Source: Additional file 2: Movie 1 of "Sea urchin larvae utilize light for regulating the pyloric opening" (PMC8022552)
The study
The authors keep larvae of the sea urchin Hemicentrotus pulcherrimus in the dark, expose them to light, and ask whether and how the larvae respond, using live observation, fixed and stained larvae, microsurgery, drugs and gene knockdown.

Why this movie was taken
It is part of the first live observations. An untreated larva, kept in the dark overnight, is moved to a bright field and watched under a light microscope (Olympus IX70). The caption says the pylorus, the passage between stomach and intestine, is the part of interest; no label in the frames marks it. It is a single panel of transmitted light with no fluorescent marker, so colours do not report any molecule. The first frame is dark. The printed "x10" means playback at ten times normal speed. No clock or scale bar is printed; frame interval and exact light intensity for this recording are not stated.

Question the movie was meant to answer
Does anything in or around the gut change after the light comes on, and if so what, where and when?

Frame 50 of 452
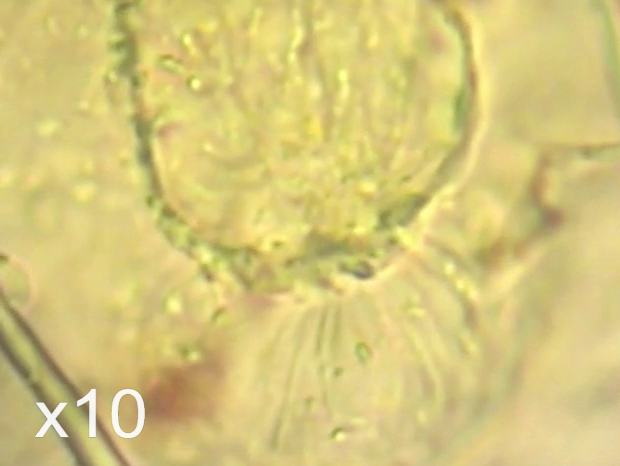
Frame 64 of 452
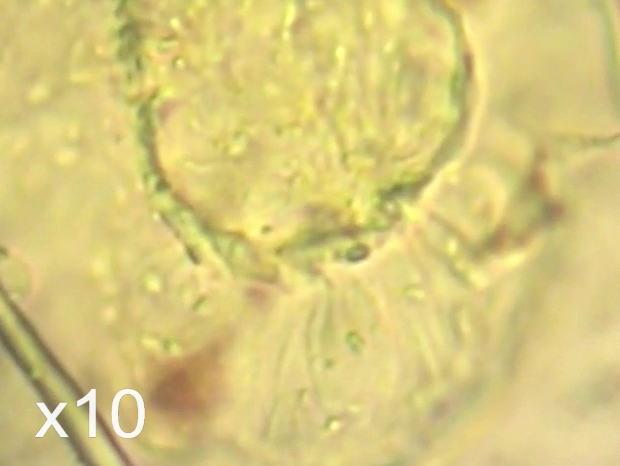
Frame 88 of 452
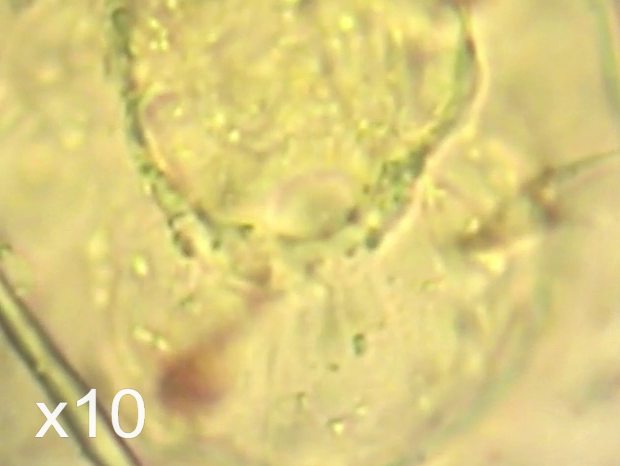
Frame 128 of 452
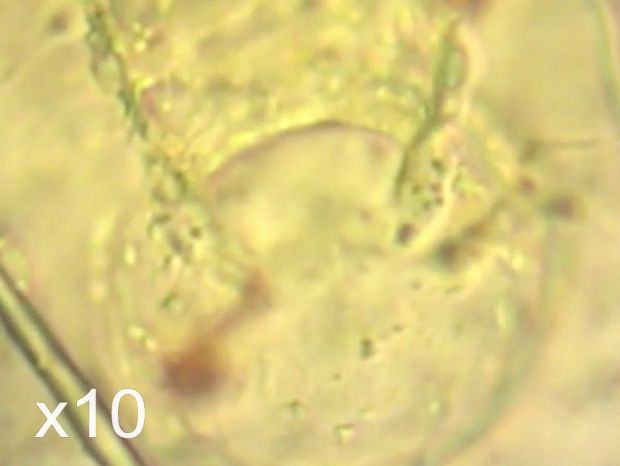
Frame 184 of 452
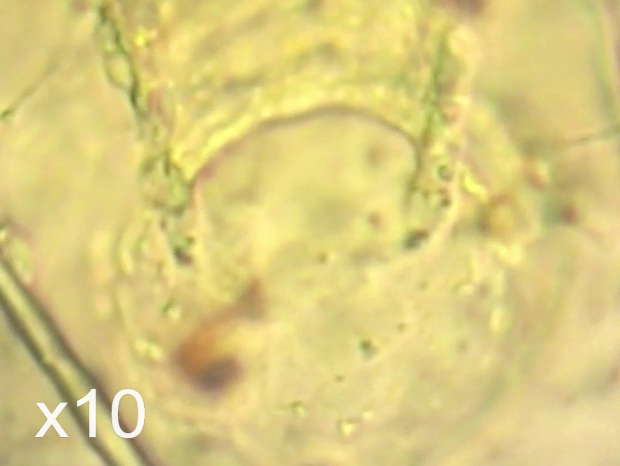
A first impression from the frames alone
The closed pylorus opens into a wide arch after a delay following light onset. At frames 6-39 the junction is a puckered dark spot with cells crowded around it. It loosens at about frames 50-64, shows a pale oval at frames 88-90, and is a broad arch by frames 103-128 that widens a little more to about frame 150. The flanking wall tips separate while the skeletal rod and intestinal granules barely move, so drift cannot explain it. A lag of tens of frames leaves room for a relay from photoreceptors to ring-cell relaxation, which is inference. A gut sphincter that responds to light in an eyeless larva would be a real surprise, but one larva without a dark control cannot prove that light caused it.

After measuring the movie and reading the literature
Light opens a sea urchin larva's stomach exit
In one filmed larva the closed exit of the stomach opens wide some time after the light comes on and later closes again, an event the source paper already shows as its main result and traces to light with tests on many other larvae.

What cannot be tested comes first. The movie shows one larva with no dark baseline, and no other movie exists, so neither light as the cause of this opening nor any step of a relay can be tested in it.

What is seen is firm: one opening and one reclosing in one larva. The passage between stomach and intestine is a tight pucker when the light appears at frame 4. Its seam thins at about frames 60-80, a pale lens appears at 84-88, and by 100 there is a plain arch. Two marks on the flanking walls move apart in opposite directions, from 157 px at frame 60 to 249 at frame 154. Three tracking windows give 92-96 px, and tracking backwards returns to within a few pixels. Four pairs of landmarks away from the passage do not widen in this way. Drift or focus cannot make this hole. The passage then narrows slowly and closes at about frames 390-412. Against the first reader, intestinal granules do move, by up to about 11 px in one frame, and their tracks are weak.

The reading, a light response through a relay, is supported by the paper's counts in fixed larvae. Open pylori rise from 4.0% to 17.9% at two minutes and fall to 1.5% at six. Removing the anterior neuroectoderm or blocking Go-opsin, 5HT2 or nNOS removes the rise, and serotonin or a nitric oxide donor restores opening in the order a relay predicts. Heat, red light and room light give no rise.

Some numbers weaken the link for this one larva. Only 8 of 52 live larvae responded. If I apply the authors' own sum to their controls, 4-15% would open within five minutes without strong light, against about 40% with it (my arithmetic). So I put light as the cause of this opening at 0.75, and the general effect in this species under these conditions at 0.95. What fills the delay is unknown, and the authors leave a question mark between 5HT2 and nitric oxide.

None of this is new. It is the paper's title, and Fig. 1a prints two stills from this movie. The plot of individual timings, Fig. S1, could not be displayed; I read only its legend. A 2024 paper by the same group repeats the result and adds the anus. Gut twitches are the only leftover. They are common before opening but return at frames 340-415, and they are probably ordinary contractions.

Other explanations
1. Spontaneous opening caught by chance or selected for display. For: control-derived 4-15% over 5 min, 8 of 52 live responders. Against: strong-light population rise with a 2 min peak. About 0.20. 
2. Warming or mounting. For: strong lamp; field shift at frames 11-13. Against: heating to the same 24 degrees gave no rise. Mounting of this larva is uncontrolled. About 0.04. 
3. Drift, rotation or refocus making a false hole. For: rod shift of 8-9 px and lower rod sharpness. Against: null pairs do not widen, tips move in opposite directions, and the hole recloses. Under 0.01. 
4. Stomach contraction pushing the pylorus open, alone or with relaxation (a mechanism rival, not exclusive with light). For: gut twitches before and during opening. Against: the nitric oxide donor SNAP opens it without light. Untested in the movie.

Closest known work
PMC8022552 (source, opened): same larva, same event, same stills; nothing differs. PMC11489725 (Nat Commun 2024, passages opened): same group; restates light-driven pyloric opening through brain serotonin (19.11% of 2778 larvae) and adds anal opening, dopamine and mutual exclusion. It differs in using fixed larvae and in studying the anus. PMC12630818 and PMC8830728: search abstracts only, not opened; other light responses. What is left as new after these: nothing about the opening itself; only the uncontrolled note on gut twitches.

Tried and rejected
Drift, focus and exposure as the source of the opening: rejected. Automatic arch-rim detection: failed when closed (frames 88, 436, 448), not used for the opening time. Reading wall-mark distance as lumen width: rejected. Granule and pigment tracks: weak, used only as rough nulls. Decline of twitches after opening: not upheld, since they return at 340-415. Supplement plots: could not be displayed.

